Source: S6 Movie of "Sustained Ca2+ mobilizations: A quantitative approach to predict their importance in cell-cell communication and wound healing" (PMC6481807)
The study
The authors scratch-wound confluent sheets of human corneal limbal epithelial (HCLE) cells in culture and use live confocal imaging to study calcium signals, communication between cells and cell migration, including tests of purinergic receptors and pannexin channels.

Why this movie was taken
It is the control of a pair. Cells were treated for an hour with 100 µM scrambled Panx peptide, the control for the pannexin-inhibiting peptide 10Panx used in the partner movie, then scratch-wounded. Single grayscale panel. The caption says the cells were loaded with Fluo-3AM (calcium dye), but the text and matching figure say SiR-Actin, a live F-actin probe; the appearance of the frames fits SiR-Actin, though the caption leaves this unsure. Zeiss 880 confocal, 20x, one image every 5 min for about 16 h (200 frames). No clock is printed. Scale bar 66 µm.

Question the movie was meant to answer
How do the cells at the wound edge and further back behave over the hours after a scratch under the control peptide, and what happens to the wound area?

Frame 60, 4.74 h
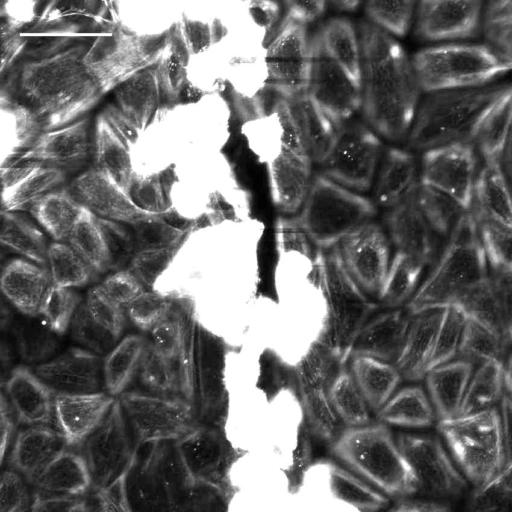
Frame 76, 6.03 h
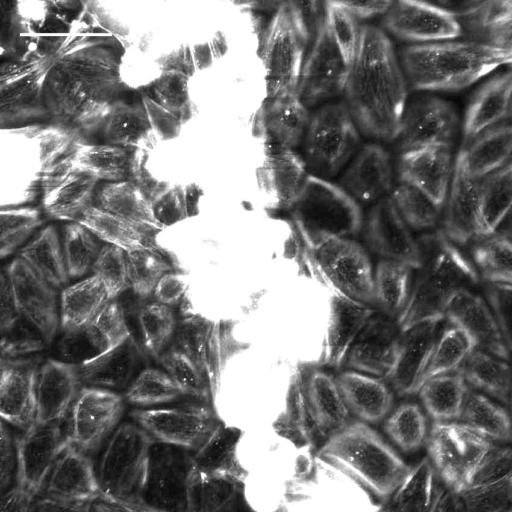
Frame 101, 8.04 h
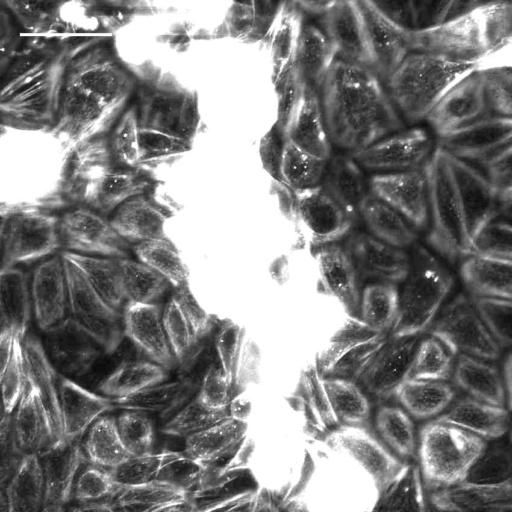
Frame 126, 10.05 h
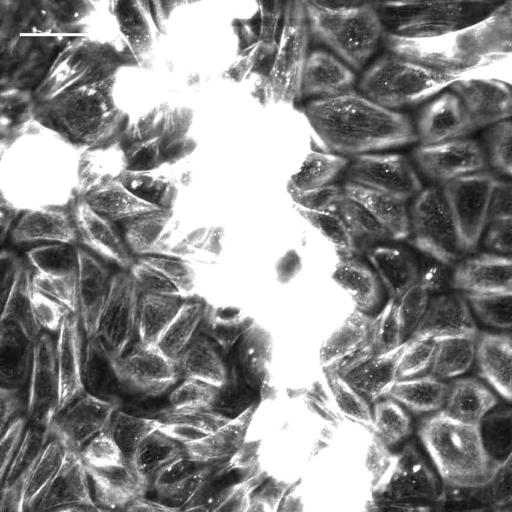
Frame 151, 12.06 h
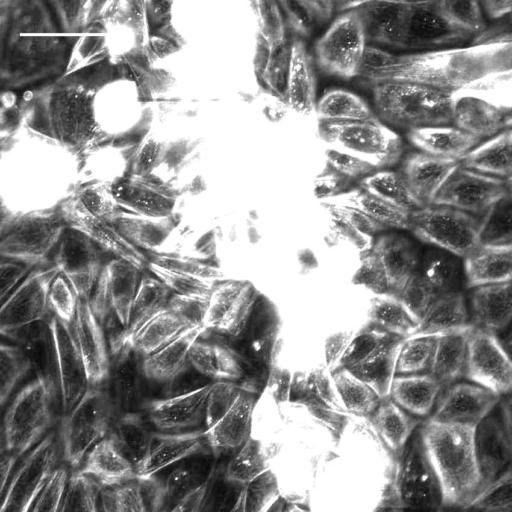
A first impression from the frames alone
Left cells keep flowing long after visible closure and align most strongly hours later. Seen: the last notch fills by about 6.4 h, yet left followers move fast until about 7.7 h. By 11.4-12.8 h they form elongated, fibre-rich cells pointing into the seam. Known: contact with an opposing sheet normally stops migration. Inference: either free space persists under the plug, or dead bodies fail to give the contact signal that living neighbours give, so the sheet cannot sense closure.

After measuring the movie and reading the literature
Cells coast into the healed seam, then stop
After one scratch in a corneal cell sheet looked closed, nearly all measured patches of cells beside the seam kept drifting towards it while slowing over about six hours; a small clean stretch in one other, differently treated movie did so for at least four hours, so dead cells in the seam are not needed to explain it.

What could not be tested comes first. There is no debris-free wound under the same control peptide, the plug is clipped white, and neither force nor density was measured. The movement is seen; its cause is inferred.

When two halves of a wounded sheet meet, cells are expected to stop. The reader saw left-hand cells carry on, and suggested that dead neighbours fail to signal closure. The persistence is real. The last gap vanishes at about 5.8 h, as in the paper's Fig 8B, yet 58 of 59 left patches and 65 of 67 right patches still move towards the seam at 6-8 h, and 61 of 63 and 51 of 64 at 8-10 h; by 13-15 h only 18 of 79 and 1 of 51 do. Left minus right velocity, which stage drift cannot fake, falls from 34 um/h in hour 3 to 20 in hour 6, 8 in hour 9 and zero near hour 12, then reverses. The steepest half-hour fall is at 5.5 h, as the gap shuts. Cells therefore appear to be braked by meeting, but not halted.

The reader's refuting test was persistence in a clean wound. One stretch of the 10Panx movie offers a partial version. Living edges meet there at frames 46-54, with almost no saturated pixels until about 8 h; 4 of 5 left and 12 of 12 right patches still advance at 4-6 h, and 5 of 5 and 11 of 12 at 6-8 h. Relative to its rate at closure, this stretch slows less than either debris-filled one. Debris therefore seems unnecessary. The limits are a different peptide, slow left patches, bright bodies nearby, and wound still open higher up.

The second claim, strongest alignment hours later, fails. The rise beside the plug is within ordinary variation, whose 95th percentile is 0.41 in 60 boxes, and pixels never covered by the plug show none in hours 10-12 (0.11-0.12). The fan emerges where a 97-99% saturated area fades to 5%: mostly cells uncovered, not newly aligned.

The simplest account is a sheet that runs down after contact, shifts its seam towards the slower side and relaxes. The left sheet contracts before closure and expands late, but is near neutral in hours 6-7, so crowding as the brake remains a guess.

Published collisions of identical epithelial sheets already show boundaries moving 15-20 h after contact when sheets are unequal, and flow turning divergent. The source paper traces cells to 6 h only. What remains new is one further case, in one corneal wound.

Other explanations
(1) Dead bodies fail to give a stop signal (reader): predicts longer flow at debris. After closure the clean S5 stretch keeps 0.72 and 0.51 of its closure rate at 2 h and 4 h; the debris stretch of the same movie 0.41 and 0.13; the control 0.64 and 0.33. This goes the wrong way for the rival, but is one stretch each, closing at different times. That the bright bodies are dead was not tested. About 0.07. (2) Free space persists under the plug: cannot be tested, since pixels are clipped and there is one plane. Left cells do emerge in ground once covered. About 0.3 as a contributor in S6. (3) Open wound elsewhere keeps pulling: true within S5 until 7-8 h; outside the S6 frame unknown. About 0.3 as contributor. (4) Stage drift: faint substrate marks moved at most 2 px in x and 5 px in y over frames 3-39, with correlation fading to 0.36 and an unreliable last match; no mark survives closure. Left-minus-right velocity is immune. Rejected for convergence only. (5) Late fan is uncovered rather than newly aligned: supported by loss of saturation and no late rise in never-covered pixels. About 0.8.

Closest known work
PMC9276766 (opened by passages; Nat Commun 2022): collisions of homotypic epithelial sheets by velocimetry. Same: sheets of unequal size or density keep displacing their boundary for 15-20 h after meeting, and convergent flow becomes divergent. Differs: stencilled MDCK sheets, no scratch debris, equal sheets reverse shortly after contact rather than about 6 h later. It also cites deformation and traction waves long after collision; that work was not found by title and was not read. PMC5990758 (search abstract only): density sets cell velocity. PMC6481807 (source, opened): same movie, analysed to 6 h. Left as new: only the roughly 6 h decay and reversal in one HCLE scratch wound.

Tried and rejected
My first report said there was no step at closure; half-hour bins show the largest single fall at 5.5 h, so that is withdrawn. It also called the S5 stretch free of debris without limit; this holds only to about 8 h. Longer flow beside debris: not found. Late alignment above local variation or in never-covered pixels: not found, although the tensor reads synthetic 15-degree stripes as 14 degrees. Stage drift: rejected for convergence. Seeing beneath the plug: impossible. Steady crowding by divergence: only partly borne out. No repeated or spliced frames evident.

